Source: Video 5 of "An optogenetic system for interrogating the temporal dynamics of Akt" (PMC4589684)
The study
The authors build a light-controlled version of the kinase Akt. Its kinase domain is fused to the light-sensitive part of Arabidopsis CRY2 (CRY2-Akt), and the CRY2 partner CIBN is anchored at the plasma membrane (Myr-CIBN). Blue light makes the two bind, bringing CRY2-Akt to the membrane, where upstream kinases can activate it; binding reverses in the dark.

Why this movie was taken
It tests light given to only one part of a cell. A serum-starved C2C12 cell (mouse myoblast line) expresses Myr-CIBN, CRY2-Akt and Lifeact-RFP (red, marks filamentous actin). It received a single 440-nm laser pulse at one spot; the white circle appears to mark this spot (5 µm diameter). Single panel, confocal microscope. The printed clock runs from 00:00 to 22:00, most likely min:s, over 89 frames (about 15 s apart if so). Exactly when the pulse falls on this clock is not stated. Scale bar 10 µm.

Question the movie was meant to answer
Does local light stimulation of CRY2-Akt affect the cell's actin, shape or position, and if so where relative to the spot and when?

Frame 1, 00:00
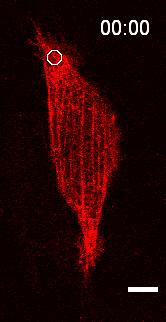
This C2C12 myoblast is at rest in a contractile, elongated state: Lifeact-RFP shows long, roughly parallel stress fibres running along a spindle about 90 µm long and converging on dense actin at both tapered ends. Such fibres are actin bundles cross-linked and pulled by myosin II, usually anchored to the substrate at focal adhesions, so the cell is probably under tension along its axis.

Normally, growth factors activate PI3K, which makes PIP3 in the plasma membrane; Akt binds it and is phosphorylated by PDK1 and mTORC2. Serum starvation keeps that input low. Here light replaces the recruitment step: a pulse should make CRY2-Akt bind Myr-CIBN at the membrane, where upstream kinases can activate it. The marked spot lies in one tapered end, so the far end and flanks serve as internal comparisons. In other cells, Akt signalling has been linked to Rac-driven, branched actin assembly and ruffling, so local protrusion is a plausible response.

A thin process already extends beyond the spot, and faint, fuzzy actin fringes border both ends and one flank, so some peripheral actin exists at the start of the clock. Only growth beyond this would suggest a response. Lifeact reports filaments, not Akt's location or activity.

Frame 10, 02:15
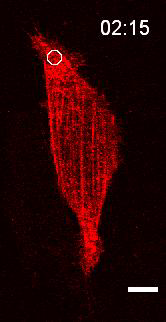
The myoblast is remodelling its peripheral actin while its contractile core stays put: the long stress fibres and both tapered ends keep their positions, so tension along the cell axis is probably largely maintained. At the targeted end, the thin process beyond the spot shortens by about 1 µm and thickens into a blunter, denser Lifeact-filled stub by 02:00 to 02:15, and the fringe beside the spot becomes more ragged and spiky. Filaments are probably being redistributed there as much as newly assembled, because the total area covered by actin beyond the spot shrinks by about a quarter.

The change is not exclusive to that end. A short, thin protrusion appears on the straight flank from about 00:45 and persists, changing shape, and the far end's fringe becomes more compact and rounded. Ordinary edge turnover could therefore explain much of this. Locally recruited Akt driving Rac-dependent assembly remains possible, but with the pulse time unknown, these minutes may even precede stimulation. Sustained outgrowth biased toward the spot would be more telling.

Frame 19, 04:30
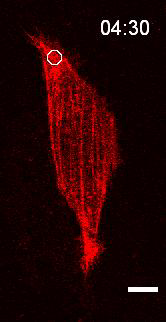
The myoblast is still turning over its edge actin without committing to outgrowth at the targeted end. The fringe beside the spot thins and draws in by 04:30, and the process beyond it becomes narrower and more pointed, with faint filaments at its tip reaching perhaps 1 to 2 µm farther. The base broadening noted at 02:15 was therefore not sustained, which weakens it as a sign of an Akt response. The small protrusion on the straight flank also fades by about 03:45, as expected of a short-lived protrusion that fails to stabilise, probably for lack of firm adhesion.

At the far end, Lifeact gathers into a denser clump that flares sideways by 04:30, so the spot has no monopoly on actin rearrangement. The long stress fibres hold their positions, suggesting their anchorage is intact. Nothing here separates an early, weak light response from ordinary turnover, or from a pulse that has not yet been given.

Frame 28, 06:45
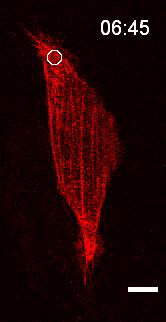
The myoblast is now extending thin actin bundles from both tapered ends while its core stays anchored. Beyond the spot, the process changes little until about 05:30, then by 06:00 sharpens into a straight, faint spike that reaches roughly 3 to 4 µm farther and persists. At the far end, the lopsided Lifeact clump becomes a fringe on both sides by 06:30, and slender spikes project beyond it, the longest by a similar distance.

Filopodia-like growth, with filaments elongating in parallel at their tips, would fit this shape and speed. Some of the far-end spikes could instead be pre-existing processes filling with actin, or fibres left as the clump draws in slightly.

Because both ends respond alike, local Akt activity is not needed to explain the outgrowth, though a signal spreading through the cell remains possible. The stress fibres keep their positions, so the cell has lengthened only at its fine processes. The general Lifeact dimming may be bleaching rather than filament loss.

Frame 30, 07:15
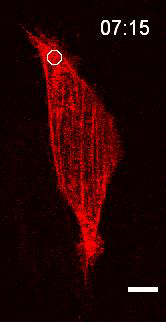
The myoblast keeps its shape and anchorage over these 30 seconds while its Lifeact signal rises, first around the targeted end and then throughout the cell. At 07:00 the signal is denser in the taper just inward of the spot, and short spikes fringe both sides. By 07:15 the long stress fibres, the flanks and the far end are brighter too. Filaments may be gathering near the spot, but a cell-wide rise this fast is more likely a small change in focus or illumination than new polymer everywhere, so the local gain is only tentative. The recovery also weakens my suggestion at 06:45 that the dimming was bleaching, which would not reverse.

At the far end, the actin clump becomes a compact, spiky knot, and its paired spikes reduce to one main process without clear further growth. The process beyond the spot has not advanced either. Local Akt-driven assembly would need to persist near the spot and produce protrusion to be convincing.

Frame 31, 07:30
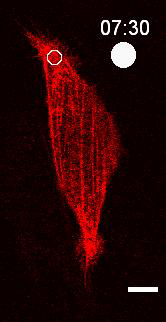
The myoblast has just received its light pulse: a solid white disc appears beside the clock at 07:30, the symbol that marks every one of the 12 stated light pulses in the study's companion ruffling movie. CRY2-Akt should now be binding Myr-CIBN at the membrane near the spot. With another CRY2/CIBN pair, recruitment took under 10 seconds and reversal about 5 minutes (PMC5309899); kinase activation and any actin response downstream should take longer.

The actin shows no clear response yet. The stress fibres and both tapered ends hold their positions. The fringe beside the spot looks slightly wider and fuzzier, but the far-end knot also loosens, so this is within the edge turnover already seen. Lifeact inside the spot dims only as much as the rest of the cell does, so the pulse has not visibly bleached or dispersed local filaments.

The earlier fringe changes, the spikes at both ends and the 07:00 to 07:15 rise around the targeted end therefore belong to the unstimulated baseline, not to Akt. A convincing response must now exceed that restlessness near the spot.

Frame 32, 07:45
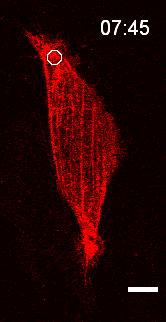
The myoblast shows no distinct actin response in the first 15 seconds after its pulse. The white disc is gone at 07:45, which fits a single brief stimulation at 07:30. By now CRY2-Akt has probably begun to bind Myr-CIBN near the spot, but phosphorylation by PDK1 and mTORC2, and then any signal to Rac or other actin regulators, must follow before filaments change. Lifeact cannot show those steps.

The cell extends no new process at the targeted end. The fringe on the spot's outer side thickens slightly into clumps, continuing a small gain that began before the pulse, while the faintest tip of the process beyond the spot is no longer visible, through either slight retraction or loss of weak signal. The oblique bundle leading from the spot along the flank looks sharper, but so do stress fibres throughout the cell, so a small focus or image-quality change is likelier than local bundling. The far-end knot tightens again, continuing its baseline turnover.

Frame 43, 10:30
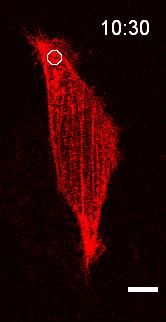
The myoblast is building a modest amount of extra edge actin around the targeted end in the three minutes after the pulse, without net advance. From about 08:00 the fringe on the spot's outer side thickens into short spikes, and actin now covers about a quarter more area beyond the spot than on average before the pulse. The process itself first reaches about 1 µm farther, around 08:30 to 08:45, then shortens; from 09:30 its tip frays, and by 10:00 to 10:30 it is a brush of fine, diverging spikes on a denser base. Filaments elongating at several tips while the old process partly withdraws would produce this. The timing allows a step downstream of membrane-recruited Akt, perhaps Rac-driven assembly, but the gain only slightly exceeds the largest baseline values and had begun to rise at 07:00 to 07:15, before the light, so it is weak evidence.

The bulging flank gains Lifeact and a more ragged edge by 10:00 to 10:30. At the far end the knot flares to one side as its trailing process fades, and it begins to lose actin-covered area. The core stress fibres hold position, so any response is confined to the periphery.

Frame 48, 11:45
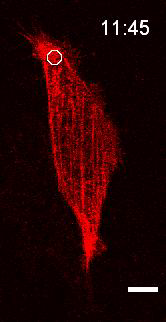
The myoblast holds the extra actin at its targeted end until about 11:30, then begins to lose it, about four minutes after the pulse. The brush beyond the spot persists in every frame and its finest spikes reach perhaps 2 µm farther, but the dense Lifeact base stops growing and its densest part begins to thin by 11:45. Thin bundles are therefore probably elongating without new network behind them, so this is not a spreading lamella, and a local effect of recruited Akt is no better supported than at 10:30.

The bulging flank also thins by 11:45 and its edge softens, so its earlier gain was probably ordinary turnover. A low lobe closer to the spot comes and goes on the same flank.

The far end is now withdrawing actin: its side flare narrows, its knot slims, and its actin-covered area drops below anything seen before the pulse. A very faint process is visible well beyond the knot from about 11:00, probably an existing fibre, perhaps left behind as denser actin leaves it. The central stress fibres stay anchored.

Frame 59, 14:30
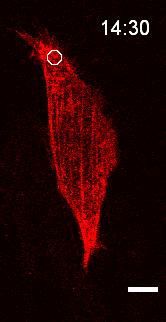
The myoblast loses its early gain at the targeted end and then starts a second, stronger outgrowth about six to seven minutes after the pulse. From 11:45 the dense base and fringe around the spot shrink, and by 12:30 to 13:30 the actin beyond the spot covers no more area than before the light, though a few fine spikes remain until about 13:00. The first gain was therefore transient and may have been ordinary turnover. From 13:45 a denser, more directed process forms, and by 14:30 its tip is roughly 1 to 2 µm beyond the 11:45 tips. Spikes losing filaments or merging into a bundle that then elongates would explain this.

Elsewhere the edge draws in: the bulging flank smooths and loses area, and the far-end side flare sharpens into a spike around 13:00 to 13:30, then shrinks, while the far end continues to narrow and lose actin. Growth is now confined to the side of the spot, which favours a local Akt effect, although the complete retreat before it argues for caution. The main stress fibres keep their positions.

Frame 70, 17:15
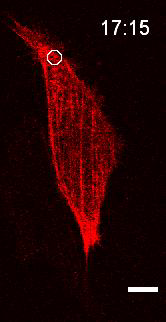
The myoblast lengthens at the targeted end while it draws actin in from the opposite end, nearly ten minutes after the pulse. The process beyond the spot grows almost steadily, gaining 1 to 2 µm by 15:00, widening from 15:30, bearing a spiky outer fringe around 16:00 to 16:45, and ending at 17:15 as a fuzzy wedge with one straight edge, its tip 4 to 5 µm farther out. Branched assembly filling between bundled filaments would explain both the length and the breadth.

In other work CRY2 and CIBN separate within about five minutes in the dark (PMC5309899), so growth this late suggests that Akt's downstream signals, or the actin already assembled, outlast membrane recruitment.

The far end does the reverse: its tail thins to a thread, its dense part draws in by about 3 to 4 µm, and its actin-covered area falls by about a third. Opposite changes at the two ends are what a cell polarising toward the spot would show, although a process already pointed this way at baseline. The bulging flank only flickers. The central stress fibres stay in place.

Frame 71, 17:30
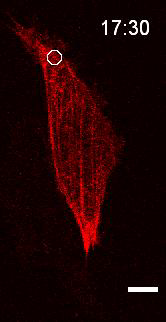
The myoblast holds its new protrusion over these 15 seconds but does not extend it. The wedge beyond the spot still reaches about as far, now as a faint, tapering tip, while its straight edge softens into a diffuse, fuzzy border. The bundle along that edge may be loosening or fraying into finer filaments.

Lifeact also dims around the spot, along the adjoining flanks and through the stress fibres. A loss this fast and widespread more likely reflects a small focus or illumination change than actin disassembly, so the weaker signal near the spot is not evidence that the Akt response is ending.

At the far end, the knot resolves into two short prongs and its trailing thread fades; part of that fading is the general dimming, but it also continues the withdrawal of the past several minutes, which has gone beyond baseline turnover. The bulging flank keeps a faint ragged edge. The main stress fibres keep their positions, so the cell body probably remains anchored. The bias toward the spot is neither strengthened nor weakened.

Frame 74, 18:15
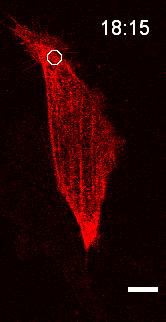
The myoblast is thickening the base of its new protrusion and putting out fine lateral spikes there, rather than pushing the tip farther. From 17:45 Lifeact builds up in the neck just outside the spot, and by 18:00 to 18:15 several faint, straight spikes, roughly 3 to 5 µm long, fan from the neck's straight-flank side. The tip reaches about as far as before but becomes a sharper, slightly forked bundle. Parallel filaments elongating from a dense, probably branched network would explain the spikes, with Rac or Cdc42 activity downstream of Akt a possible driver.

Lifeact also recovers in the cell body and far end, supporting a focus or illumination change at 17:30, so only part of the neck's gain may be new filament. The spikes' shape and location are better evidence for local assembly.

The far end keeps retracting even as its signal recovers: the prongs merge into one compact wedge whose tip draws in by a further 1 to 3 µm. Its actin-covered area is now about a third of the average before the pulse. The central stress fibres remain in place and the bulging flank stays ragged, so the cell is gaining actin at the targeted end while giving it up at the other.

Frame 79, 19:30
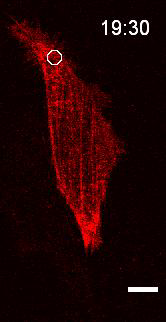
The myoblast now puts edge assembly into a second site, a lobe on the bulging flank roughly 20 µm from the spot, while the protrusion beyond the spot stalls. The lobe gains Lifeact and a ragged margin from 18:30, stands out by 18:45 and persists. A notch separates it from the rest of the bulge by 19:00 to 19:30, when fine parallel spikes line its outer edge. A small branched-actin lamella or ruffle, with the edge drawing in beside it, would explain this.

The lobe lies on the targeted half of the cell, so spread of membrane-tethered Akt or a downstream signal is possible, but this flank was already restless. It makes the response less exclusive to the spot than my 18:15 note implied.

The protrusion keeps its length and dense neck. Its long lateral spikes fade by about 19:00, leaving a short, fuzzy fringe, so they were transient. The far-end wedge splits into prongs again without clear advance, and the stress fibres remain anchored.

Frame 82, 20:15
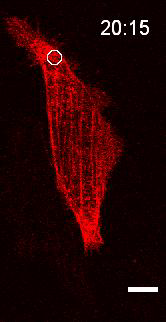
The myoblast resumes advance beyond the spot, about 12 to 13 minutes after the pulse, while the second site on the bulging flank reaches its peak. The protrusion swaps its thin tip spike for a broader, blunt, fuzzy front about 2 µm farther out, and Lifeact concentrates in its neck, most clearly by 20:15. Short-filament assembly filling in around the older bundle would explain this. Area beyond the spot grows by about a tenth in 45 seconds, so the stall at 19:30 was a pause. Stress fibres also look brighter, so part of the neck's gain may be focus or illumination.

The flank lobe is at its densest and most compact at 20:00, then at 20:15 looks more diffuse without spreading, as a ruffle does when it folds back or begins to spread thin. Between it and the spot, the cell edge sharpens into a smooth oblique border, possibly a bundle under tension. The far-end prongs merge into a blunt foot that neither advances nor retracts, so the withdrawal there has paused. The central stress fibres stay in place.

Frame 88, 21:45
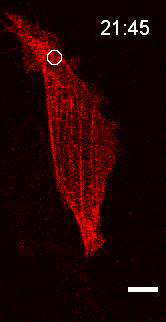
The myoblast now broadens its targeted end sideways, about 14 minutes after the pulse. By 21:00 faint, fuzzy Lifeact skirts widen on both sides of the protrusion's neck. A small separate lobe also appears just inward of the spot on the bulging-flank side. These persist to 21:45 and reach roughly 2 to 5 µm from the denser core, and the targeted end's actin-covered area grows by nearly a fifth. Thin, diffuse sheets edged with short spikes suggest branched assembly in small lamellae or ruffles, possibly Rac-driven downstream of Akt. They emerge while Lifeact dims across the cell, so a brightness change cannot explain them.

The protrusion's blunt front sharpens again into a forked, pointed bundle, which reaches only 1 to 2 µm farther.

Meanwhile the bulging flank draws in slightly and its lobe fades, so that second site did not stabilise. The far-end foot develops a small side flare and regains 1 to 2 µm, well short of what it gave up. This contrast strengthens the bias toward the spot, although one cell cannot prove Akt caused it. The central stress fibres hold position.

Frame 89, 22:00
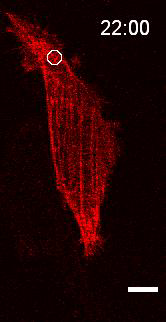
The myoblast ends the movie still remodelling actin mainly around the targeted end, about 14.5 minutes after the pulse. Both faint skirts beside the protrusion's neck persist at 22:00, and the small lobe just inward of the spot becomes a more isolated patch, perhaps a ruffle losing its link to the edge. The smooth border between that patch and the bulging flank looks sharper, but so do many stress fibres, so a slight focus change is likelier than new bundling. The protrusion's tip is thinner, without clear advance. The far-end side flare shrinks slightly and the bulging flank stays faint and ragged.

Over the whole movie, two lasting changes follow the pulse. The targeted end advances by about 9 µm and covers about three times as much area beyond the spot as before; the far end's actin tip withdraws by about 8 µm. Overall length therefore hardly changes, and the centre of the actin-covered area moves about 5 µm toward the spot while the central stress fibres shift by no more than about 0.5 µm sideways. This resembles an early step of polarised migration. Local Akt signalling could drive it, but the pre-existing process and the lack of an unstimulated control cell leave spontaneous polarisation possible.

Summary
This serum-starved myoblast keeps a stable core of stress fibres and a restless actin edge. Light should recruit CRY2-Akt to membrane Myr-CIBN, where PDK1 and mTORC2 can activate it; Lifeact shows only the filaments downstream.

Before the pulse (a white disc at 07:30), both tapered ends and one flank turned over actin, and a thin process already extended past the spot. From 08:00 to 11:30 the actin beyond the spot covered about a quarter more area than the earlier average, as a spiky fringe and a brush, but this rise had begun just before the light and was gone by 12:30 to 13:30. Sustained outgrowth began at about 13:45. The process lengthened into a wedge by 17:15, stalled to 19:30 while its base thickened, then advanced again and spread thin skirts by 21:00. A lobe on the bulging flank (18:30 to 20:15) failed to stabilise. The far end withdrew from about 10:30 to 18:30 and then regained only 1 to 2 µm. The central stress fibres held.

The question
The movie answers this largely, for one cell. After the pulse, actin grew most just beyond the spot: from 07:15 to 22:00 the protrusion gained about 9 µm in reach and its actin area roughly tripled, with lasting growth starting about six minutes after the pulse. The opposite end withdrew by about 8 µm, its actin area falling to about a third of the pre-pulse average at 18:15. Overall length therefore stayed near 90 µm, while the centre of the actin-covered area moved about 5 µm toward the spot. The central fibres shifted sideways by 0.5 µm at most, so this looks like an early, polarised step of migration rather than translocation of the whole body.

Cause is less certain. The disc is a sound time marker, since it appears once for each of 12 stated pulses in the companion ruffling movie. But the edge was active beforehand, a process already pointed this way, and there is no light-only or kinase-dead control. Akt recruitment and activity are not visible here.

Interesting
1. The two ends change in opposite directions, and the far end leaves its baseline range at about 10:45, some three minutes before sustained outgrowth begins. Rear withdrawal may therefore help to start the front, or both may follow one polarising signal. In other cells, local Rac-driven protrusion raises membrane tension and activates Rho at the opposite side through mTORC2, and contractility can in turn promote Rac at the front (PMC13279283). I am confident of the withdrawal of actin, less of the order's meaning. Test with a membrane marker and a Rho sensor, and by stimulating the opposite end.

2. The main growth comes after recruitment should be fading: another CRY2/CIBN pair dissociates in about five minutes (PMC5309899), and in the paper's whole-cell stimulation movie the edge signal of CRY2-Akt falls to half about five minutes after it rises. Downstream signals or self-sustaining actin may outlast recruitment. I am fairly sure of the delay, less of its cause. Image CRY2-Akt and Rac activity together, and add an Akt or PI3K inhibitor after the pulse.

3. Both ends move along the cell axis while the central stress fibres barely shift. The fibres may be a stable frame along which the ends remodel, with adhesions lost first at the far tip; that is a guess. Image paxillin, and combine local stimulation with mild myosin inhibition.

